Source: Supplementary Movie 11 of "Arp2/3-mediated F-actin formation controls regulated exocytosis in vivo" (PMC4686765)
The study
The authors film single secretory granules in living salivary glands dissected from third-instar Drosophila larvae and kept in culture, and use drugs and genetics to test what the actin cytoskeleton does in secretion. The granules are large (3-8 µm across) and filled with mucin-type cargo, which is released at the apical membrane into the gland lumen.

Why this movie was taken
It is one of the drug experiments. Glands already secreting were given 10 µM cytochalasin D, which blocks actin polymerisation, immediately before imaging. The only marker is Sgs3-GFP (shown in white), a tagged cargo protein; membranes and actin are not labelled. Single panel, a cropped view of a larger field shown in the next movie. Confocal imaging; the printed clock runs from 00:00:00 to 00:30:40, read here as h:min:s (format not stated). Scale bar 5 µm. No untreated gland is shown.

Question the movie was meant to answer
What happens to individual granules and their cargo over time when actin polymerisation is blocked?

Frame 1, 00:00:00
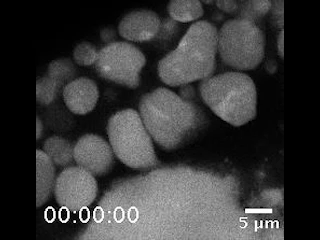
Each salivary gland cell packs Sgs3, a heavily glycosylated mucin-type glue protein, into giant granules and releases it across its apical membrane into the lumen. Sgs3-GFP marks only this cargo, so granule outlines show where cargo is held, while the membranes, the actin and any fusion pore must be inferred. In other work on this gland, a granule that fuses with the apical membrane acquires an actin coat, and actomyosin squeezes out the viscous contents within about two minutes (PMC10501449). Cytochalasin D stops new filament assembly, so the test is whether granules still fuse, and whether they then empty, hold their cargo or change shape.

At the clock's zero the drug has already acted for about 22 minutes, because this sequence is cut from the middle of the full-field recording, yet the cells are still loaded. The wider field shows that the large continuous Sgs3 pool is the gland lumen, already filled by earlier secretion. Round granules about 6-8 µm across look like intact stores. Others are 10 µm or more, angular or bilobed, beyond the usual range, and several have held such shapes since the first minutes of the full recording; they may have fused with one another, or opened to the lumen and stalled or swollen. One elongated granule tapers towards the lumen, possibly at a fusion site, but a single frame cannot show whether the two are connected.

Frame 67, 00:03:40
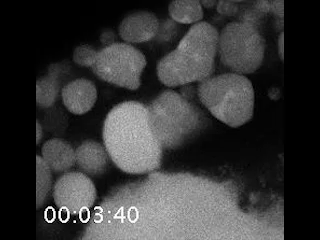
The elongated granule beside the lumen brightens in two sudden steps and swells instead of emptying, so it has very probably fused with something. Between 00:00:10 and 00:00:20 its Sgs3-GFP rises by about 17% with almost no change in size; over the next minute it widens by about a fifth and lengthens by about 15%. It then pauses and dims by about 8%. Between 00:02:20 and 00:02:30 it brightens by another 17%, again before it grows, then rounds up and loses most of its taper, reaching about 10 by 13 µm from about 7.5 by 11 at the clock's zero. The lumen and other granules hold their brightness through both steps, which argues against a focus or illumination change.

In other work on this gland, swelling and rounding mark the onset of fusion (PMC10501449), and Sgs3-GFP dims as mature granules acidify (PMC9813115). Brightening before growth therefore fits a pore that first lets protons out, followed by entry of fluid or luminal secretion, perhaps with no new actin to resist it; backflow of cargo alone would not brighten the granule before enlarging it. The two steps could be a pore that closed and reopened, or one fusion with the lumen and one with a granule out of plane. No open neck is resolved.

The neighbour pressed against it dims but keeps a clear boundary, so their contents are not freely mixing. Most other granules, even the angular ones, keep their size and shape.

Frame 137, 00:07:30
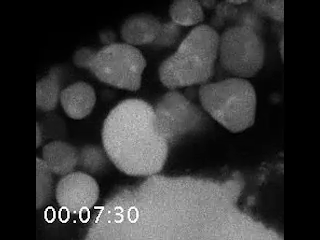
The granule beside the lumen still has not emptied. It widens slowly from about 10 to 11.5 µm, with little gain in length, and bulges on its lumen-facing side around the dimmer neighbour, becoming kidney-shaped. Its Sgs3-GFP signal does not fall as it enlarges, so simple water uptake still looks insufficient unless GFP is also brightening or the focus has changed. Its base meets a low peak of the presumed luminal pool, a plausible fusion site, but no pore is resolved. The granule is brighter than that pool, so the backflow suggested earlier cannot easily explain its signal by itself; retained concentrated cargo or fusion with another granule may contribute.

The dim neighbour fades further, probably partly by leaving focus, and does not visibly mix with it. Farther along the lumen, small Sgs3-containing projections repeatedly change shape while a dark region encroaches, perhaps an unstable apical surface. The angular and bilobed granules stay full, and none visibly collapses.

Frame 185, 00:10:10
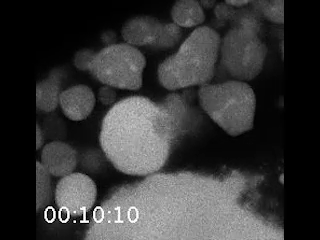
The lumen-adjacent granule is still swelling without emptying, and it is now rounding up. It grows gradually from about 11.5 to 12.5 µm wide and slightly longer, and the notch that made it kidney-shaped mostly fills in. Its contents are probably under enough pressure, or its membrane under enough tension, to push past the neighbour. The dim neighbour now seems partly overlapped by it, leaving a darker patch at their contact. This could be one granule bulging over the other or the start of fusion, but the patch argues against complete mixing. Sgs3-GFP stays bright, so the cargo is being retained rather than squeezed out.

The luminal pool broadens where it meets the granule's base, perhaps because the apical surface is yielding, yet no open pore is resolved. Farther along, the lumen edge keeps reshaping, but the dark region noted earlier makes no clear net advance. Most other granules stay full; faint ones appearing or fading probably reflect a focus shift.

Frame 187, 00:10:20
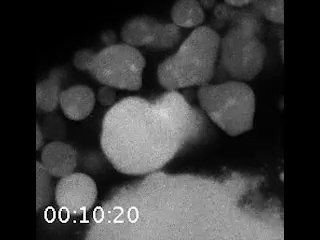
The swollen granule has now very probably fused with its dim neighbour, making one heart-shaped compartment about 16 µm across. In a single 10 s step, their dark contact patch disappears and the neighbour becomes about as bright as the large granule. Other granules keep their brightness and outlines, arguing against a general focus or illumination change. This favours fusion over the bulging alternative raised at 00:10:10.

The speed suggests more than cargo mixing: viscous mucin should spread slowly, whereas protons could escape through a new pore almost at once and unquench GFP in the neighbour's own Sgs3. A spot at the junction, brighter than either granule had been, fits densely packed cargo that has just become fluorescent, although inflow or overlap could contribute.

Blocking actin assembly therefore does not prevent this membrane fusion. The merged granule keeps its cargo, and a thin dark gap still separates much of its base from the presumed lumen, so release remains unproven.

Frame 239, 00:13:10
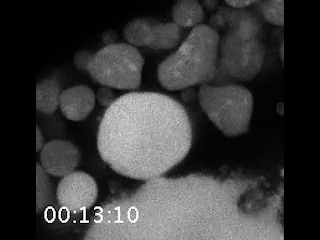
The fused granule relaxes into one nearly round compartment but still does not empty, which strengthens the case for fusion. Its notch is almost gone by 00:10:50 and the outline is rounded by 00:11:10, then changes little, ending about 16 by 15 µm. Membrane tension and internal pressure probably drive this rounding; neighbouring dimmer, angular granules barely change.

The bright junctional spot disappears within 30 s and Sgs3-GFP becomes even throughout, so the cargo mixed or decondensed faster than I assumed when I called mucin spreading slow. The out-of-focus remnant of the neighbour also fades, probably as it is drawn into the merged body.

The compartment now tapers to a narrow contact with the presumed lumen, possibly a fusion site, but it stays brighter than the pool and does not shrink. With actin assembly blocked, rounding proceeds without expulsion. Farther along, the dark region becomes a rounded, partly enclosed pocket, perhaps apical cytoplasm bulging into the lumen.

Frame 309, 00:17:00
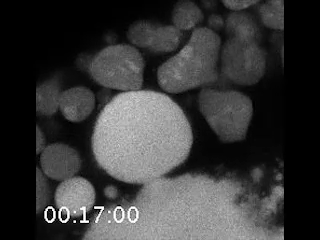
The fused compartment goes on swelling and holding its cargo, growing slowly from about 16 by 15 to 17 by 16 µm with no abrupt step. If it is roughly spherical, that is about a fifth more volume, yet its Sgs3-GFP dims little, if at all. Slow inflow from the lumen would fit, since it would add cargo as well as fluid, as would small fusions out of plane; water alone would need offsetting GFP brightening. Its base now abuts the presumed luminal pool more broadly, and the dark gap there is hard to see, but a brightness difference remains, so an open pore is still unproven.

A granule about 2 µm wide appears beside the contact and persists, probably having moved into focus. The enclosed dark pocket farther along breaks up: it partly fills, darkens again, then opens into a ragged lumen edge with patchy Sgs3, supporting an unstable apical surface. Dim angular granules keep their shape, so swelling is not general.

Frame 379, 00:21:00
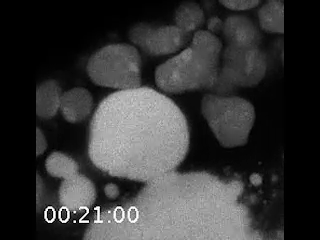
A second granule pair has very probably fused, again without needing new actin filaments. Between 00:19:10 and 00:19:20 a dim, round granule about 7 µm across more than doubles its Sgs3-GFP signal in one 10 s step, almost to the level of the bright granule touching it, while keeping its size. Only afterwards does it shrink, to about 5.5 by 4 µm by 00:21:00, drawing out a neck towards its partner. A jump before any shrinkage fits unquenching of GFP as an acidic, closed granule connects to a neutral one, so the bright partner may already have been open to the lumen. Fusing onto it would then be compound exocytosis.

The shrinkage suggests that cargo leaves through the neck, perhaps driven by membrane tension. Yet the partner stays about 7 µm wide and no brighter, so cargo may pass onward out of view, or the granule may be tilting out of focus.

The giant compartment's growth slows, adding only about 5% to its cross-section and levelling off after about 00:20:20, and it stays full; its contact with the lumen looks broader and more continuous. Farther along, patchy Sgs3 clears, leaving small round bodies beside a retreating lumen edge.

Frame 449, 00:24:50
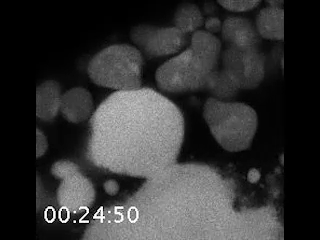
The giant compartment is now very probably open to the lumen, yet it still holds most of its cargo. Sgs3 runs without a visible gap through a contact several micrometres wide, although the unlabelled membrane leaves this short of proof. Growth has ended: the middle of the compartment narrows by about 1 µm, but its base spreads, so its cross-section falls by only about 3%. That is too little to show leakage, and the softening of one edge means a focus shift could account for it. The compartment stays somewhat brighter than the lumen, so mixing is incomplete. In other work on this gland, normal pores open to only about 1.6 µm before actomyosin empties the granule (PMC10501449). If the passage here is wider than that, pore size is unlikely to limit release; what is probably missing is the squeeze that new actin would support.

In the second pair, the smaller granule dwindles to a bent knob as its neck widens, supporting gradual absorption into its partner. Farther along, Sgs3 refills the lumen beneath the dark region, leaving a ragged bay, so the retreat noted earlier was reversible. The dim granules stay full.

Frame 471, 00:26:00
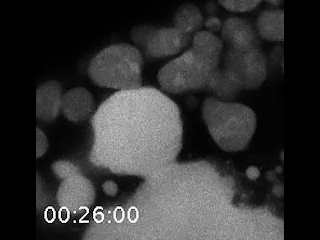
The giant compartment is losing its taut, rounded form while still holding most of its cargo. From about 00:25:00 its side facing the second granule pair gradually flattens and then indents, leaving a blunt corner near the base, and the main body narrows slightly, from about 16 to 15.5 µm. An open connection that has relieved internal pressure would fit, with the slack membrane now being dented by the surrounding cytoplasm. A small focus shift could exaggerate this. The broad contact with the lumen persists, and Sgs3-GFP dims toward it, consistent with partial mixing. Any leakage is slow, and nothing resembles an organised, whole-surface collapse.

The second pair barely changes, so absorption of its smaller granule has slowed or stalled. Farther along, the ragged bay widens modestly as the lumen edge slopes back and small, dim Sgs3 bodies appear beside it, possibly from another plane. The dim, angular granules stay full.

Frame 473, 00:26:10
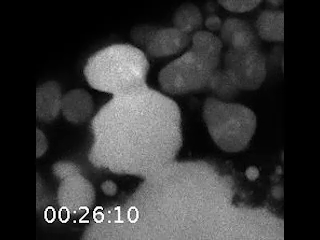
A third granule has very probably fused with the giant compartment, again with actin assembly blocked. Within one 10 s step, the dim granule on the side away from the lumen more than doubles its Sgs3-GFP signal, while other dim granules do not change. Their boundary gives way to a neck already about 6 µm wide, probably pulled open by membrane tension. Because the giant compartment appears open to the lumen, this looks like compound exocytosis: a granule joining the surface through one that fused earlier. In other work, untreated glands rarely do this (PMC10501449).

The new partner is now brighter than the giant compartment, so inflow alone cannot explain its jump. It had faded by more than a quarter since the clock's zero, as other unfused granules also faded, yet it now shines about half again as bright as it began. Bleaching could not be undone like this, so much of its GFP was probably quenched by a deepening acidity and recovered as protons escaped. Its pre-existing bright patch persists in place, so the cargo itself has not yet mixed. This makes it likely that this angular granule was closed, against my opening suggestion that such granules might already be open and stalled.

It rounds and widens from about 9.5 to 11.5 µm, perhaps as its cargo hydrates, though brighter edges exaggerate this. No emptying is visible yet.

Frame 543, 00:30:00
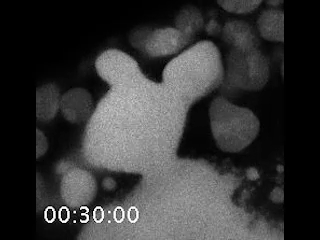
A fourth granule has very probably fused with the giant compartment, again with actin assembly blocked. The bilobed granule stays dim through 00:29:40, then nearly doubles its Sgs3-GFP signal by 00:29:50, in one 10 s step, briefly exceeding the compartment it joins; by 00:30:00 the two match across a broad neck. It was therefore probably closed and acidic too, and this looks like more compound exocytosis.

The third granule meanwhile drains steadily into the compartment. Its Sgs3-GFP evens out with the compartment's by 00:26:50; it shrinks from about 11.5 to 9.5 µm in those 40 s, then more slowly to a knob 7-8 µm across. The compartment fills out from about 16 to 17.5 µm and loses its dented sides, so much of the cargo has probably moved inward rather than out to the lumen. Membrane tension is a likely driver.

The broad lumen contact persists without emptying the compartment. The second pair's knob nearly vanishes, through absorption or defocus. A separate granule brightens by about 40% over the minute from 00:26:50 and then levels off, too gradually to resemble the fusion steps, possibly through focus or partial unquenching.

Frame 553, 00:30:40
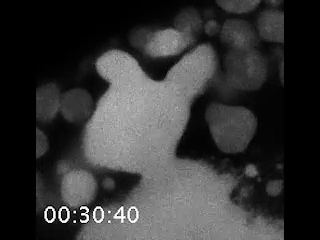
The fourth granule is now draining into the giant compartment, as the third did. Over 40 s it narrows steadily from about 7.5 to 6 µm into a finger-like lobe, while the crease at its neck opens into a smooth curve. The compartment's adjoining side bulges slightly outward and Sgs3-GFP stays even across the junction, so cargo is probably flowing inward. Membrane tension, pulling the small lobe into the larger body, would suffice, though some tilt out of focus may contribute.

The third granule's knob barely changes, so its absorption has slowed. A separate granule between the two lobes brightens further without joining either, perhaps through focus or partial unquenching.

The compartment ends the movie broadly joined to the presumed lumen yet still full. With actin assembly blocked, granules still fuse, but cargo pools in a growing compartment instead of being squeezed out. This fits a role for new actin in keeping fused granules separate and driving expulsion, though no untreated gland is shown for comparison.

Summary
Salivary gland cells store Sgs3 glue in giant granules that fuse with the apical membrane. In other work on this gland, actomyosin then squeezes out the cargo within about two minutes (PMC10501449). Here, about 22 minutes into actin blockade when the clock starts, granules very probably kept fusing, but the main fused compartment grew instead of collapsing. A granule beside the lumen brightened in sudden steps at 00:00:10-00:00:20 and 00:02:20-00:02:30, each followed by swelling; at least one was probably a pore opening. It very probably fused with a dim neighbour at 00:10:20, rounded by 00:11:10, and grew to about 17-18 by 16 µm by 00:17:00, levelling off after about 00:20:20. By 00:24:50 it appeared broadly joined to the lumen, yet its cross-section fell by only about 3%; it then lost its taut shape. Two more granules very probably joined it, at 00:26:10 and 00:29:50. Each shrank towards it, probably drawn in by membrane tension. A separate pair apparently fused at 00:19:20. Several dim granules stayed full and separate.

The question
The movie answers this partly. Blocking actin polymerisation does not stop granules fusing: the steps at 00:10:10-00:10:20, 00:26:00-00:26:10 and 00:29:40-00:29:50 show it best, supported by the joined lobes at 00:30:40. Cargo can move between fused granules, but the main compartment stays swollen and full. The frames at 00:17:00, 00:26:00 and 00:30:40 show this retention, the last two despite apparent continuity with the lumen. Fusion to the lumen itself, and when it began, is inferred because membrane and pores are unlabelled. Without an untreated gland or an actin marker, this movie alone cannot prove that lost actin causes the swelling, granule-to-granule fusion or failed expulsion. The study's latrunculin A recording shows similar giant, full compartments, which makes a side effect of one drug less likely.

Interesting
Three dim granules each brighten about twofold within 10 s of joining. Unfused granules fade through the movie, yet the third granule rebounds to about half above its starting brightness, so its fading was not mainly bleaching. Acidic interiors that neutralise and unquench GFP would explain this, as mature granules acidify and lose Sgs3-GFP signal in other work (PMC9813115); I am fairly confident, though inflow or decondensation could contribute. A pH-insensitive cargo tag, a pH sensor and an extracellular dye would separate these.

Dim granules touch one another without obvious fusion, while the bright compartment gains partners repeatedly. Its membrane may have acquired apical lipids or SNAREs, making it a fusion target that actin normally shields. This is moderately likely, from few events. Imaging PIP2 and syntaxin reporters with and without drug, and depleting the SNAREs, would test it.

The first granule swells after each brightening step, and later lobes drain into the large body. Lumen fluid may flow in and membrane tension may empty small lobes. Confidence is moderate for both: in the study's dextran recording, without the drug, luminal dextran enters a fused granule that then swells, and those granules swell normally at fusion (PMC10501449). Volumetric imaging with membrane and lumen dyes, osmotic shifts and a tension probe would help.

